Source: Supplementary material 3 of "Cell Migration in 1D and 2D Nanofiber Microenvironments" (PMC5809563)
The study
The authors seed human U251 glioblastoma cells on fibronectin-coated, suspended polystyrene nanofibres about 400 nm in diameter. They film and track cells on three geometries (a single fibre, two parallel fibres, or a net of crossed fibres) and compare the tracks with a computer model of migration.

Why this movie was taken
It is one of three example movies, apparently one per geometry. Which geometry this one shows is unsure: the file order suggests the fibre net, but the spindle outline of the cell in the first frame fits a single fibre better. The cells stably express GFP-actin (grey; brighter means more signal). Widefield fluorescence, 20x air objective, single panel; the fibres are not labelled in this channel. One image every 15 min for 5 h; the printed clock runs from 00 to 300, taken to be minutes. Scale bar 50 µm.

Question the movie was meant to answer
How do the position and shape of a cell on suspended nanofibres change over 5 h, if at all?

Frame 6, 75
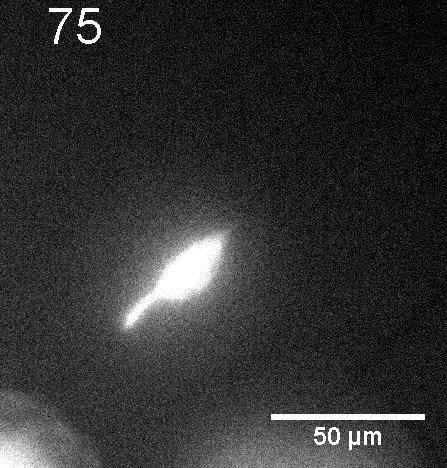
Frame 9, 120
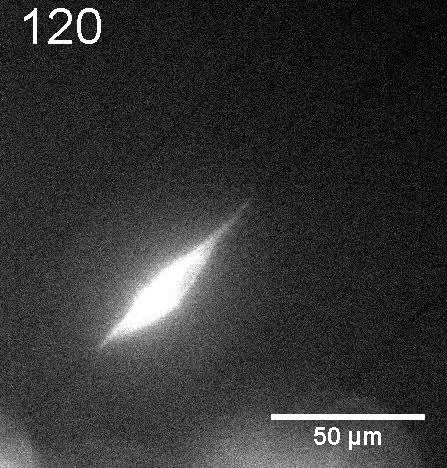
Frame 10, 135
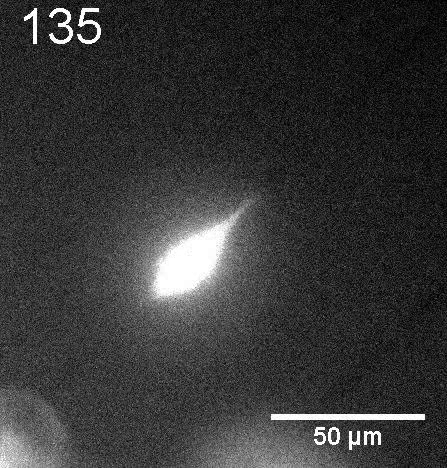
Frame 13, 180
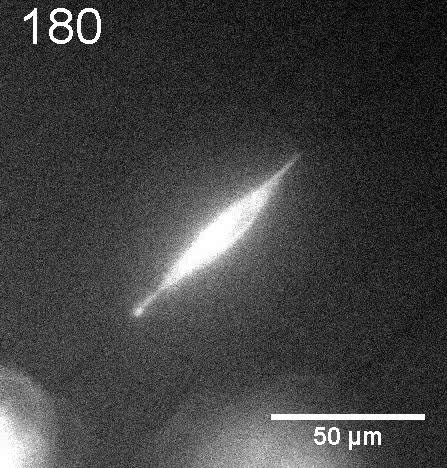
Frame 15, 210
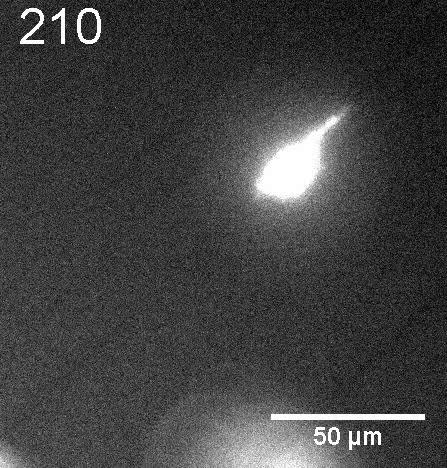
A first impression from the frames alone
Every release ends at nearly the same cell length, whatever the length before it. After all five major releases the visible tip-to-tip span is about 40 to 47 µm (roughly 46, 47, 43, 46 and 44). The spans in the preceding frames differed widely (about 97, 69, 80, 63 and 68 µm). The amount withdrawn therefore scales with the excess length. The notes treat each collapse separately and do not mention this shared end point. An elastic rest length would explain it: recoil stops when stored tension is spent, set by cortex, microtubules, intermediate filaments or the size of nucleus plus body. Alternatively, a fixed contractile programme or a second adhesion cluster near the body could catch the retreating rear. It is not a strict minimum, because the compact body at 285 is only about 30 µm long, so further shortening is slower or follows a different process.

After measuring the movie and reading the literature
Five cell collapses end at similar length
A brain-tumour cell on a thin fibre was about 45 µm long in the first image after five of its six large one-ended collapses, but the sixth ended at 31.5 µm and a second cell showed no common length, so a set length is not established.

The test this idea most needs, imaging a recoil over seconds to see whether it stops at a plateau, cannot be run on frames 15 minutes apart. The test that can be run, whether every release ends at the same length, came out against it: 5 of 6 one-ended shortenings in one cell do.

The U251 cell is the source paper's single-fibre example (Fig. 2A). It stretches into a spindle and collapses from one end. Spans of 95.5, 67.0, 79.5, 61.5 and 69.0 µm are followed by 47.3, 45.7, 42.0, 44.8 and 45.5 µm: mean 45.0, SD 2.0, slope on starting length 0.04 ± 0.08. This survives moderate changes of cut-off, though the slope shifts when single events are left out.

In the next frame the same end withdraws another 16.5 µm and the cell is 31.5 µm long. The first reader treated this as a different process, but nothing in the movie separates it. With it the SD is 5.8 µm, as expected from random timing between images (P=0.35); the best five of six gives P=0.05. The parallel-fibre cell ends its five drops at 33-44 µm, with ends rising with starts if anything (p=0.09, narrow range). The pattern repeats in 0 of 1 testable movies.

What is seen at the five end points is a rounded body of 21-24 µm, one process almost gone and one of 17-18 µm left, the usual process length in this movie (18 ± 6 µm). At 285 minutes neither process remains. So 45 µm may simply be one body plus one ordinary arm. That is an inference with limits: the split depends on the cut-off, span is the sum of the parts, and the link to surviving-arm length is not significant without the two 285-minute events (r=0.54, p=0.13). Neither an elastic rest length nor coincidence is excluded. Cause is untested.

The paper plots this cell's centroid but no lengths; all text, five figures and three movies were examined. The nearest paper opened, PMC9982589, already describes stick-slip with slingshot retraction in glioma cells on such fibres, with an elastic cell in its model. What is left as new is one comparison of lengths before and after release in one cell. Hennig 2020, which may contain it, could not be opened. This is a modest instance of known behaviour.

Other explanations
1. Small sample plus choice of events (0.25). For: six-event SD fits random timing (P=0.35); best five of six P=0.05; slope depends on one or two starts. Against: the five are the largest drops and were not picked by length alone; P=0.011 if they are taken as pre-chosen.

2. Whole-cell elastic rest length near 45 µm (0.15). For: slope near zero over starts of 61-96 µm; stick-slip models use such a spring, and the source model has a cell spring constant. Against: 45.5->31.5 in the next frame; second cell ends at 33-44 µm. Not testable at 15 min.

3. Fixed contractile programme or second adhesion cluster catching the rear (0.07). For: paired strands at 225-240 min. Against: withdrawal varies 14-48 µm, unlike a constant-amount programme. Adhesions are unlabelled.

4. Saturation or threshold artefact (0.03). For: 46-70% saturation and failure at 14 sigma. Against: stable at 4-9 sigma, tips visible by eye.

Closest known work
Nearest: PMC9982589 (opened, passages). Glioma cells on suspended STEP fibres move by stick-slip with slingshot rear retraction; the model has cell elasticity k(xf-xb-1), which I read as a normalised rest length of 1. Same: cell class, fibre type, releases, elastic length. Left as new: only the comparison of post-release with pre-release length, in one cell, 5 of 6 events; not seen in the passages read.

PMC11062138 (opened, passages): review of 1D migration with length dynamics, oscillating rear and a front-back spring that may reflect volume conservation. Differs: lanes, no constant post-release length seen.

PMC6414652 (opened, passages): rear adhesion failure and recoil, but the deformable matrix stores the energy.

PMC3972233 (opened, passages): glioma cells on lines, protrusion-retraction cycles and mean length; no end-point test seen.

PMC6941913 (Hennig 2020; cited): not available, not read; it could already contain the result.

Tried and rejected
Global thresholds at cut-offs 20-40 follow the halo, not the cell. The 14-sigma mask fragments in saturated bodies. The first ROI clipped the parallel-fibre cell at 240-270 min and was enlarged; frame 1 there is mis-segmented and unused. The duplicate-frame test is valid only for the main movie: the same crop in the parallel movie was mostly black background. The additive account as a predictor of end length: not supported once the two 285-min events are left out. Plateau, tension, adhesions and nucleus: not testable here.

